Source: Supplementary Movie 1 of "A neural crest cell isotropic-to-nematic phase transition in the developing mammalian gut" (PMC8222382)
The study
The authors examine how the enteric nervous system takes shape in the fetal mouse gut, using fixed guts of several ages, live culture, mutants lacking β1-integrins in neural crest cells, and collagen imaging.

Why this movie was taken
To follow the neural crest cell network live in one piece of gut. An E14.5 mouse gut (jejunum, according to the matching figure) without the integrin mutation was kept in organ culture, embedded at the surface of an agarose gel. YFP (shown in grey) fills the cytoplasm of enteric neural crest cells and their derivatives, neurons and glia. Single panel; confocal z-stacks, maximum projected, ×10. The gut is a tube, so its two sides are distorted by projection. Spontaneous muscle contractions make the sample jitter. The printed clock runs from 20 h to 71 h over 52 frames, so about 1 h per frame (the methods state acquisition every 10 min). Scale bar 100 µm.

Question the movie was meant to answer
Does the arrangement of the YFP-labelled cell network change during culture, and if so how and when?

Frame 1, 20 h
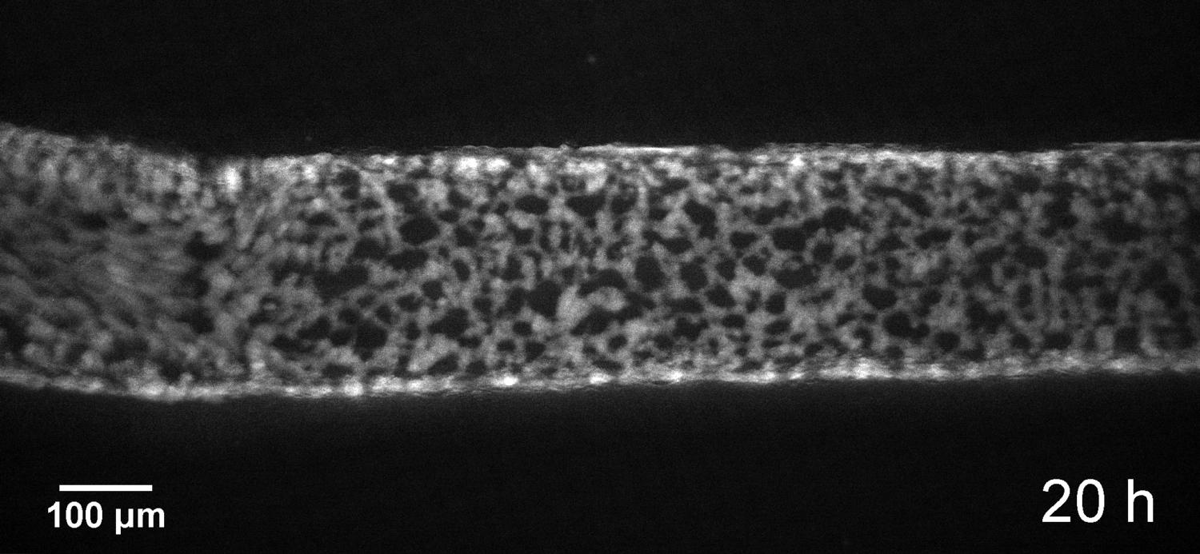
Enteric neural crest cells have already colonised this stretch of fetal jejunum and now form a continuous, honeycomb-like network in its wall. From other work, vagal crest cells enter the foregut and migrate tailward as connected chains, passing through the midgut days before E14.5. So the question here is how a resident population arranges itself. These cells proliferate, differentiate into neurons and glia, and gather into ganglia linked by fibre tracts, the future myenteric plexus that coordinates gut motility. Their arrangement probably reflects a balance between cell–cell adhesion, integrin-mediated grip on the matrix, and the surrounding smooth muscle and collagen. Cytoplasmic YFP marks the whole lineage, so it cannot separate progenitors, neurons and glia.

At 20 h of culture, YFP-positive cells form branching strands about one to a few cells wide around unlabelled gaps, mostly some 15–50 µm across and presumably filled by mesenchyme and developing muscle. Along most of the segment, strands and gaps have no obvious common orientation, and there are no well-separated ganglia. Signal is stronger at the two sides because the labelled layer is seen edge-on there; the streaky end of the segment is too blurred to judge cell alignment. The movie tests whether this mesh keeps its geometry or acquires larger clusters or a preferred axis.

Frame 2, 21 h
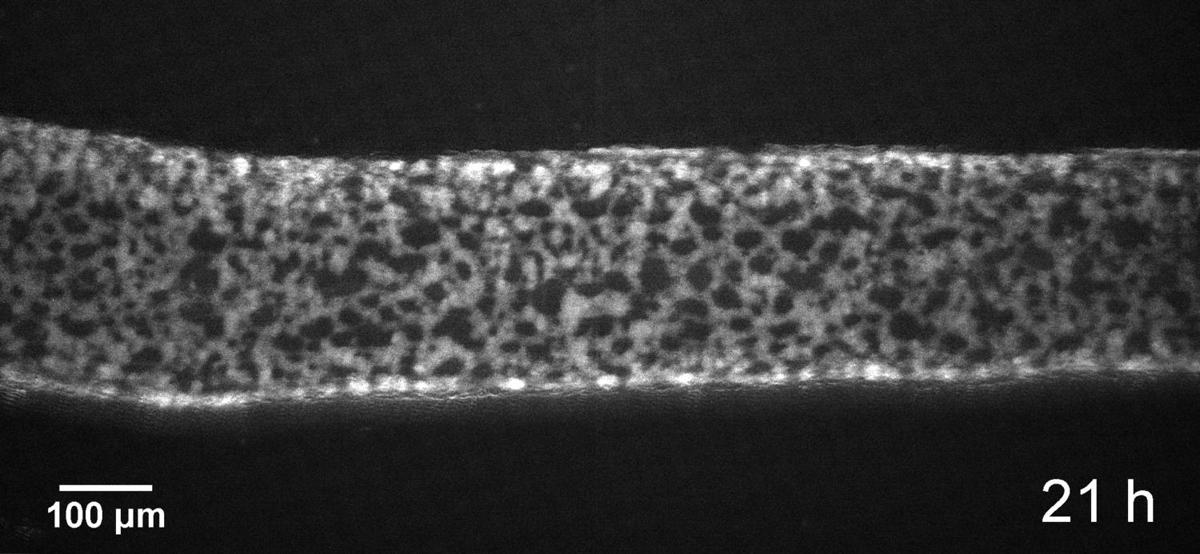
The crest cell network holds its geometry over this hour. Many of the same unlabelled gaps can be recognised between the same strands, including the column of large gaps near the wide end of the segment. The wide end, unreadable before, now shows the same unoriented honeycomb as the rest. Its earlier streaks were therefore probably motion during the z-stack, as muscle contracted, and not aligned cells or fibres.

In other work, contractions at this age are driven by the smooth muscle itself, before enteric neurons control motility, so the crest cells here are probably being carried passively by the wall. Their mesh apparently survives that strain without tearing. Crest cells can migrate tens of micrometres per hour, so individuals may still be moving along the strands, which a uniform cytoplasmic label would hide. Small differences in gap shape mid-segment are within contraction jitter, and there is no clear clustering or preferred axis yet.

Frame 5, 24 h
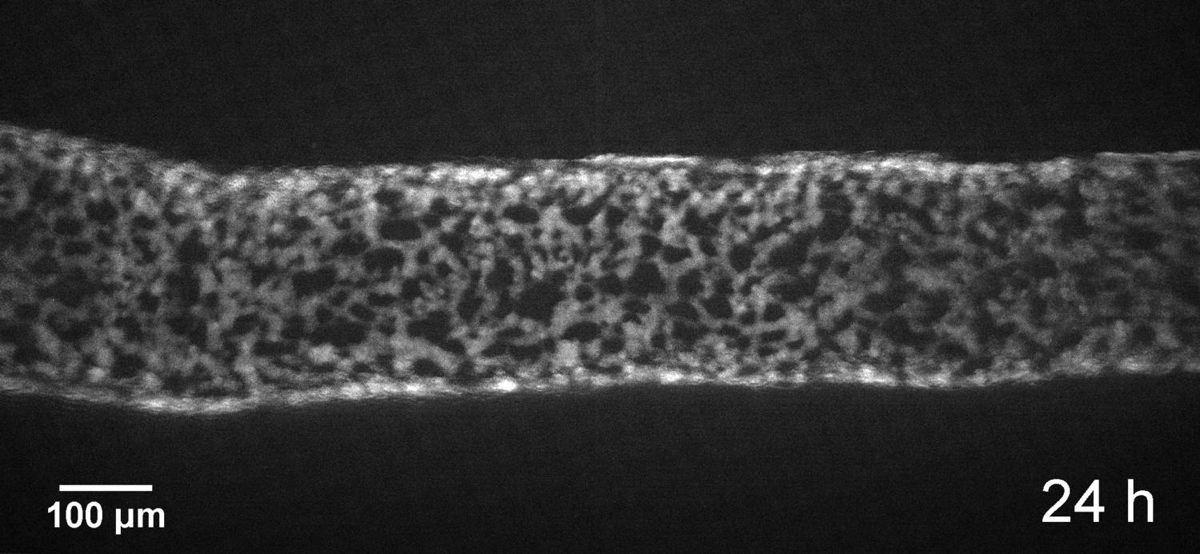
The crest cells mostly keep their neighbours over these three hours but begin to show modest local remodelling. In the region just past the wide end, the same group of large gaps can still be followed. The strands between them stand out more cleanly, and one gap below the uppermost large one has become broader and rounder. Crest cells probably slide along strands or retract thin bridges, drawing together through cell–cell adhesion, but growth of the unlabelled tissue in the gaps could also widen them. Sharper focus, or muscle slackening during the scan, would also make gaps look darker, so the higher contrast alone is not evidence of compaction.

Several of these gaps are longer along the gut than across it, but some already were at 21 h, and slight circular narrowing of the wall would exaggerate this. Strands elsewhere still branch in all directions, so neither a tissue-wide axis nor discrete ganglia is established.

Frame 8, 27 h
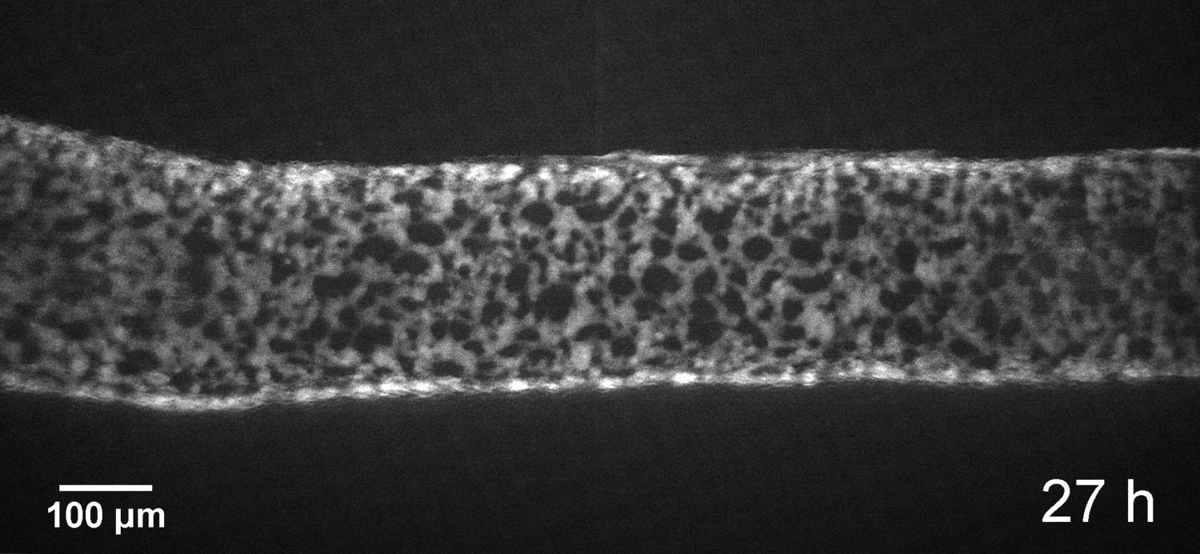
The crest cells are remodelling their mesh locally, building new links as well as opening gaps. Just past the wide end, two gaps that were long along the gut at 24 h become subdivided by labelled bridges. In each case the bridge appears over about two hours and is still there at 27 h, so a passing contraction is an unlikely cause. Crest cells or their processes probably reach across and adhere to the opposite strand, though a cell overlying the gap at another depth would look the same in projection. Nearby gaps persist between the same strands, so most neighbour relations hold.

Mid-segment, many gaps now have rounder, smoother outlines, as expected if cohesive strands pull their edges taut, but muscle motion smeared part of this region in earlier scans. The lengthwise gaps noted at 24 h therefore do not mark a lasting axis: some have been split into rounder ones, and the mesh remains unoriented without discrete ganglia.

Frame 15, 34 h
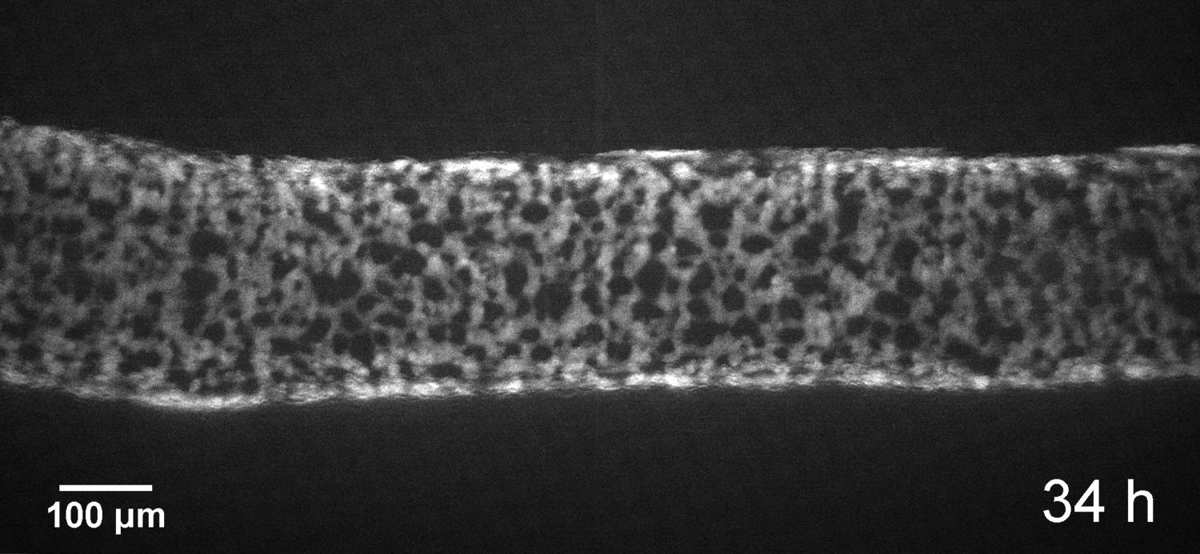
The crest cells keep remodelling gaps one at a time within a persistent mesh, and mid-segment some now show a tentative circumferential bias. Past the wide end, the upper pair of large gaps still lies beside a broad gap that has become wider and more lobed. Below them, an irregular large gap is crossed by thin labelled strands by 34 h, leaving smaller compartments. As before, bridging by cells or processes is the likeliest explanation.

Farther along, a gap becomes taller around the gut and stays so from 32 to 34 h, and short strands running across the segment flank it and recur nearby. Crest cells may be starting to align with circular muscle or collagen, neither of which is labelled here. Lengthwise muscle shortening could also produce this shape, and a neighbouring large gap narrows at 33 h, then partly rounds up again. Elsewhere strands still branch in all directions, without discrete ganglia, so a tissue-wide axis is not established.

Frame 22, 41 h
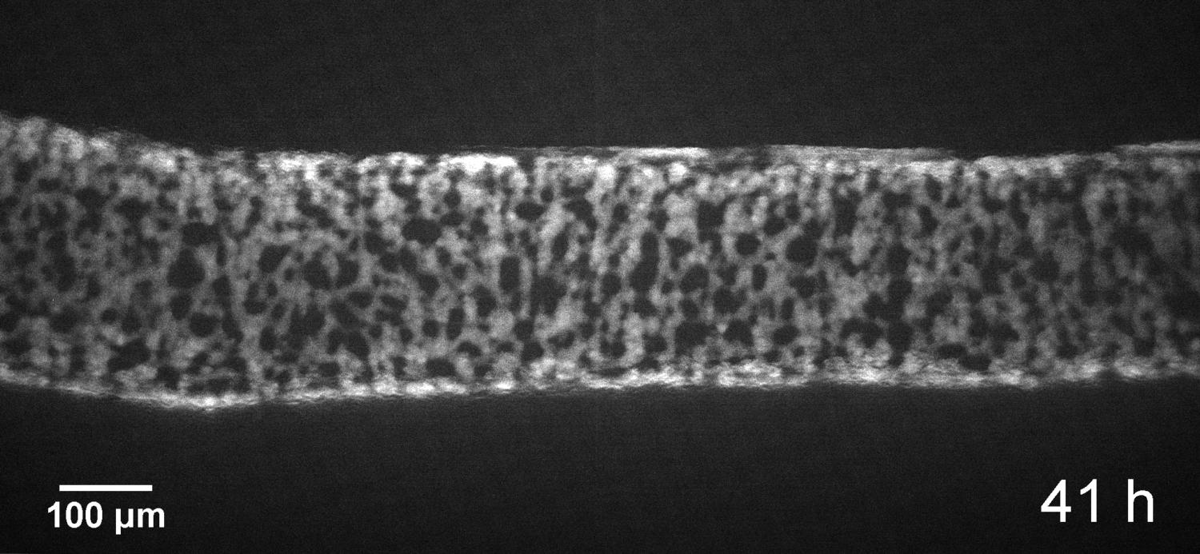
The crest cells are now turning more strands and gaps around the gut, strengthening the tentative circumferential bias noted at 34 h. It is clearest mid-segment around 36–38 h, and by 39–41 h it is also present, more weakly, toward the wide end. The tall gap stays slender through 41 h, and farther along a rounded gap joins its neighbour around the gut by about 38–40 h to form another tall gap that persists. The broad gap beside the first looks divided by strands at 40 h but is largely open again at 41 h except for a slit along its edge, so that division was not lasting.

The number of gaps has hardly changed, so the cells are mostly reshaping existing gaps rather than merging them. The spacing of gaps along the segment and the wall's width barely change, making overall muscle shortening an unlikely cause, though local contraction could contribute. Crest cells or their processes probably elongate along a circumferential cue, such as circular muscle or collagen, but neither is labelled.

Toward the wide end, the lobed gap is split by 38 h by a thin strand that persists, and many neighbouring gaps are still rounded or oblique. The mesh remains continuous, without discrete ganglia.

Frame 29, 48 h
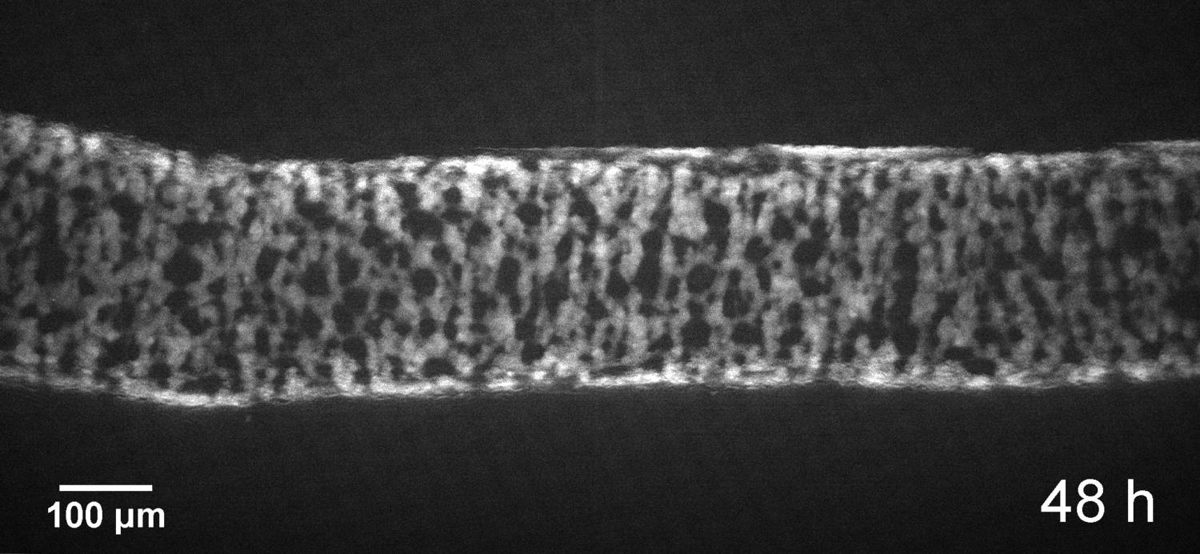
The crest cells now show circumferential bias along the whole segment, and they begin to clear links as well as reshape gaps. By about 42–44 h the gaps are elongated around the gut to a similar degree near the wide end, mid-segment and farther along, so the earlier mid-segment lead lasted only a few hours. Over the interval separate gaps in the mid-wall become roughly a fifth fewer. Toward the narrower end, a stack of separate gaps at 41 h joins by about 46 h into one tall, nearly continuous gap that persists at 48 h, and a tall gap near the wide end becomes prominent in the same way. The cells probably withdraw lengthwise bridges while keeping strands that follow a circumferential cue. The wall keeps its width and does not shorten, which argues against a passing contraction, though alignment by repeated muscle strain remains possible.

Just past the wide end, the upper pair of large gaps survives, but below the once-lobed gap many thin, spoke-like strands give way to fewer, larger gaps, some still rounded. There, cells probably retract bridges and merge through cell–cell adhesion. Reorganisation differs from gap to gap more than from region to region, and the connected mesh still lacks clearly separated ganglia.

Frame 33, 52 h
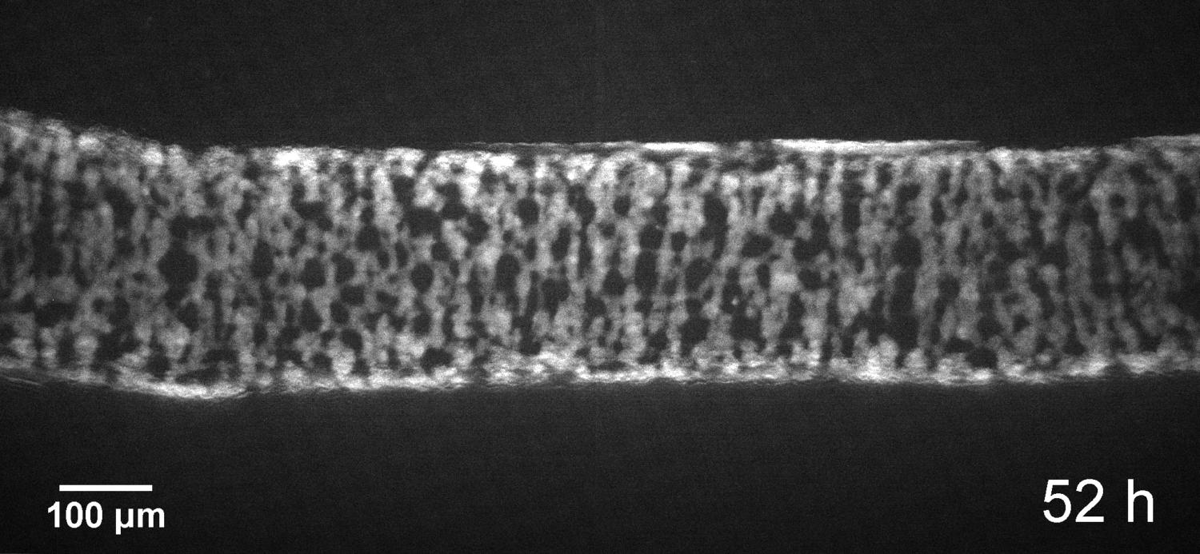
The crest cells are strengthening the circumferential order, including in the region just past the wide end, where many individual gaps had kept rounded outlines although the region as a whole was already biased. The lower of the long-lived pair of large gaps opens into the smaller gap beneath it by about 50 h, leaving a tall, tapering gap that persists at 52 h. Narrow slits between strands running around the gut also become clearer nearby. The cells there probably withdraw or thin lengthwise bridges while keeping circumferential strands, as proposed farther along. The wall drifts slightly but keeps its width, so a general contraction is an unlikely cause.

From mid-segment to the narrower end, roughly parallel circumferential strands now recur side by side. Short links still cross between them, and a tall mid-segment gap becomes more clearly divided, so bridges are still gained as well as lost. Rounded gaps remain among the strands, and the mesh is still continuous. The cells are becoming aligned before any discrete ganglia separate; muscle or collagen guidance remains a guess.

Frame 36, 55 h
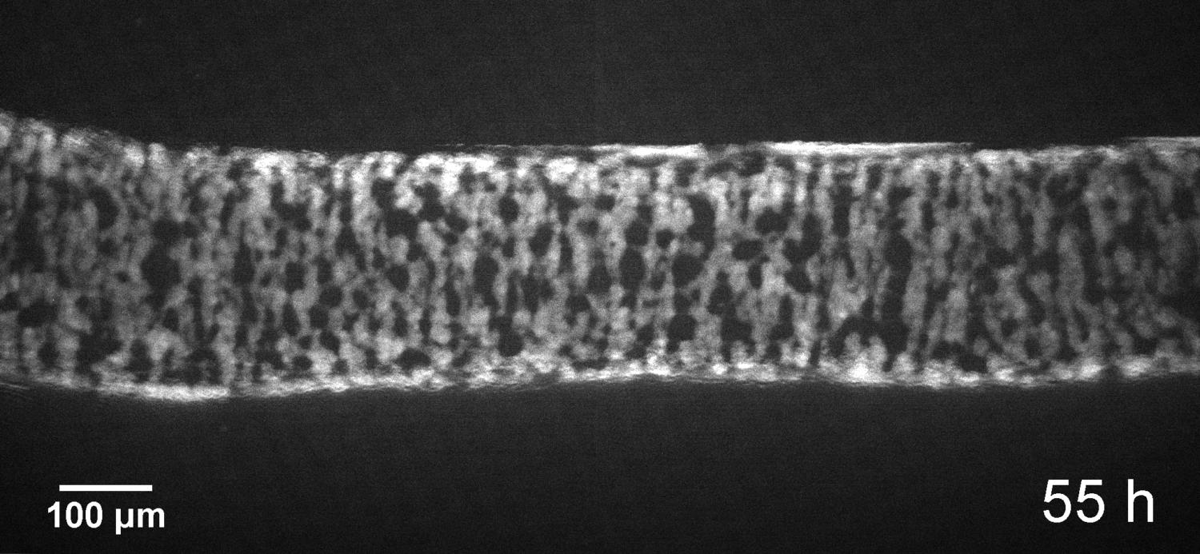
The crest cells hold the circumferential order they had reached by 52 h and make local adjustments, with a few more gaps joining. Most landmark gaps persist in sequence and are carried some 7–24 µm toward the wide end, most in the half nearer that end. The wall is therefore probably shifting and stretching slightly, carrying the cells with it, rather than the cells migrating en masse.

Between the wide end and mid-segment, a rounded gap near one side narrows from 54 h into a slender slit around the gut, beside similar slits. Flanking cells probably spread or draw together along their circumferential strands. Nearby, two gaps appear merged at 54 h but are separate again at 55 h, so a thin link was probably hidden by wall motion or briefly withdrawn; single-frame openings are weak evidence of remodelling.

A cluster of rounded gaps in the same region survives among the slits, while parallel strands remain clear toward the narrower end. This suggests alignment is a lasting tissue state rather than a contraction. It is now similar in strength along the segment but still incomplete from gap to gap, with lengthwise links retained and no separated ganglia.

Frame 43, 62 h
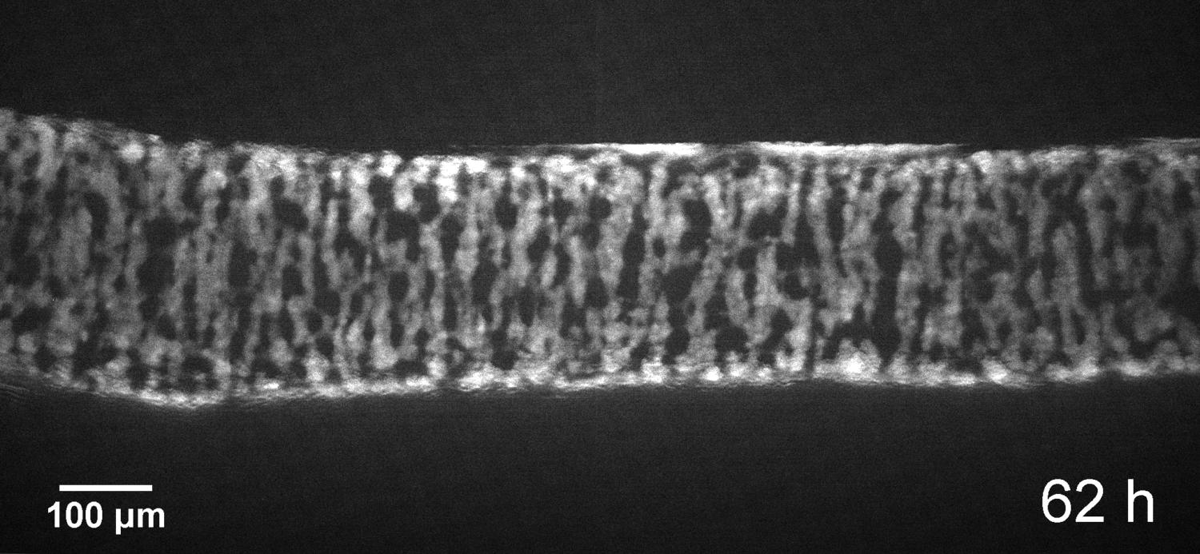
The crest cells further strengthen a circumferential order that already runs along the whole segment, joining some gaps end to end and smoothing the strands between them. Toward mid-segment, a stack of small gaps opens from 56 h into one tall gap that is continuous by about 58–60 h and still there at 62 h. Beside it, cells gather into smoother, slightly broader strands around the gut, and one becomes outlined by long gaps on both sides. Lengthwise bridges probably retract while cells adhere along the strands.

Between the wide end and mid-segment, many small rounded gaps likewise give way to slits, although a cluster near one side stays rounded. The wall dents locally by about 7% at 58 h, probably in a contraction, and recovers by 59–60 h while the alignment remains, so this order is not momentary squeezing. The number of separate gaps now changes little, so most of the joining is already done. Oblique strands and short links still keep the mesh connected. The result looks like bands rather than separate ganglia; muscle or collagen guidance remains untested here.

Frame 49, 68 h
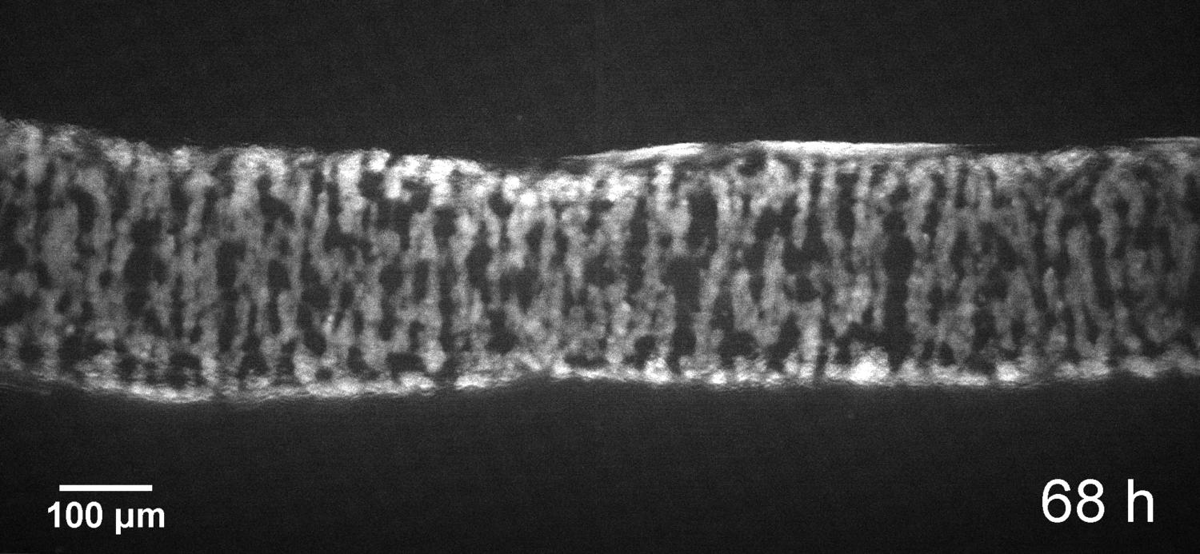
The crest cells keep their circumferential order and refine it locally, and most landmark strands and gaps stay recognisable from 62 to 68 h. Mid-segment, two gaps stacked around the gut join by about 66 h into one tall gap that persists at 68 h. Toward the wide end from there, narrow slits open by 65 h into a broader gap that survives to 68 h, while the flanking cells remain in continuous strands. Cells probably withdraw bridges and gather into these strands, as proposed earlier. Overall alignment no longer rises, so the network is near a plateau.

At 68 h the wall pinches in from both sides at one place, narrowing by about 12%, probably as a ring of circular muscle contracts. In fetal mouse gut such contractions squeeze the network around the gut and stretch it lengthwise (PMC8206791), so passive strain would oppose the elongation of gaps around the gut; the order also stood while the wall was relaxed. Repeated contractions could guide the cells only if the cells respond actively to strain. Rounded gaps and cross-links remain, so the network is banded but not divided into separate ganglia.

